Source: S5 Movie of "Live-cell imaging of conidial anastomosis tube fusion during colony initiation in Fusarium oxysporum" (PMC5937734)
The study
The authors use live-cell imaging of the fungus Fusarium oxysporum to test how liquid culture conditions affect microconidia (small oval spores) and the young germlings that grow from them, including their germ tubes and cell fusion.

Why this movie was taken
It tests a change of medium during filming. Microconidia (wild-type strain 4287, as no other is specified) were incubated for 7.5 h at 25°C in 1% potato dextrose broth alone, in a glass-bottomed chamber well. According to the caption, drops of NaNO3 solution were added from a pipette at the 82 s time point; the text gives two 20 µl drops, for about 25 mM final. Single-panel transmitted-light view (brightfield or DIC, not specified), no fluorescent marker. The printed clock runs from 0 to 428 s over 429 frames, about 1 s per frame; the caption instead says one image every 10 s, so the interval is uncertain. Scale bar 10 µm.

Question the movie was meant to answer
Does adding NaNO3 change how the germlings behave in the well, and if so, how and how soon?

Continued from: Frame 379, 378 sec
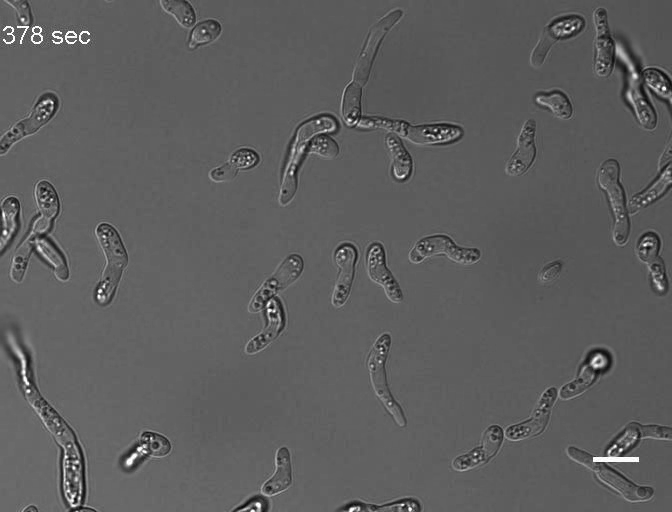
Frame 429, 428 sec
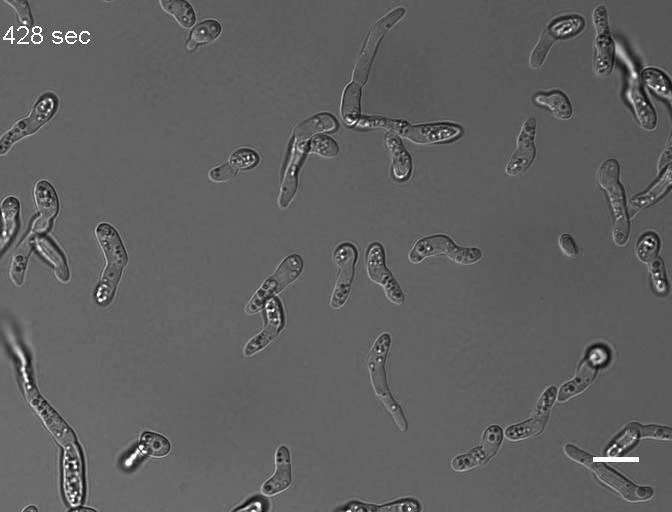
The germlings stay anchored to the end, and growth among them continues. The slender central germling's lower end gains about 1 µm, and the long upper hypha's tip and one end of the long germling by the scale bar about 0.7 µm each. They point in different directions while the opposite ends hold and focus changes little, so this is tip extension. The spore near the upper edge now carries a clear germ tube about 2 µm long: a cell that stuck while ungerminated has germinated in place.

The two tube tips that met near the scale bar now press against each other along a short face. A wall line still separates them, so this shows contact, not fusion.

This much growth suits about 8 minutes better than 50 s, favouring the caption's interval. The drift speeds I gave from the clock would then be about tenfold too high. The ungerminated spore still tumbles, reverses and ends about 7 µm away, so calm liquid alone does not hold cells.

Germlings thus went from drifting to held within three frames of nitrate: seconds, or more probably about 30 s. Either favours a physical change at the wall or glass, though without a water-only control pipetting remains possible.

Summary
*Fusarium oxysporum* germlings begin loose. After 7.5 h in dilute broth most have a short germ tube, yet from 0 to 81 s nearly all drift, turn and tilt in slow currents, and most contacts come apart. The drops at 82 s disturb the well, and the visible cells are replaced until 84 s. By 85 s about two dozen germlings hold their places, and nearly all remain to 428 s. Late arrivals also stop, while one ungerminated spore keeps tumbling, so calm water alone does not explain the stillness. Some cells hold by one end with the other raised; one such raised end comes down at about 340–360 s.

Held cells later grow. Three clear tips barely move at first, then extend from about 210, 260 and 300 s: the slender central germling by about 4 µm, the long upper hypha and the long germling by the scale bar by about 2–3 µm each. One held spore germinates from about 300 s.

Clock seconds are probably frame numbers, with frames about 10 s apart. The free spore moves about 1.5 µm and turns about 33° per frame, against roughly 0.6 µm and 10° expected in one second. At 10 s per frame the slender tip grows about 0.12 µm/min, close to the rough 0.1–0.14 µm/min of tubes in the study's long nitrate movie. The film would then cover about 71 minutes, 57 of them after the drops.

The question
Partly answered. Germlings change from drifting (0–81 s) to anchored (85 s onward) within three frames of nitrate: about 3 s by the printed clock, but more probably about 30 s. Persistence to the end, beside a free spore, makes attachment to the glass the best reading. Either delay favours a physical change over growth or new gene expression. Ions reducing wall-glass repulsion is a guess; since one spore stayed free in the same salt, the state of the wall probably matters too.

The movie cannot show that nitrate itself is responsible. The study's broth-only movie shows germlings still unattached at 12 h, which argues against simple ageing, but there is no water-only or other-salt addition, pipetting could press cells down, and the cells after 82 s are not those filmed before. Growth before the drops was not measurable, so an effect of nitrate on growth cannot be judged, and no fusion is demonstrated.

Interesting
1. The ungerminated spore that stopped by about 108 s later germinates where it sits, with a tip showing by about 300 s and a tube about 2 µm long at 428 s. The spore that stays free never does, even after touching a germling. Stickiness may therefore begin just before the tube emerges; in the study's long nitrate movie, too, germlings adhered while few ungerminated spores had (its caption). Low confidence, since this rests on two spores. Test: label adhesive polysaccharides with lectins and count attachment by germination stage under controlled flow.

2. Tips hold still for roughly 130–220 frames after the drops, then grow steadily. Germlings may need to adjust turgor or metabolism to the new medium before extending. Moderate confidence in the delay, low in its cause, as growth before the drops is unknown. Test: film attached germlings through additions of water, NaNO3 and an osmotically matched salt.

3. Growth brings held neighbours together. Two tube tips near the scale bar close a gap of about 1 µm, meet by about 378 s and press together by 428 s; another tube overlaps the base of the long upper hypha. Anchoring may help by keeping neighbours close long enough to join. Contact is likely; homing and fusion are unproven. Test: film longer with cytoplasmic or nuclear markers.

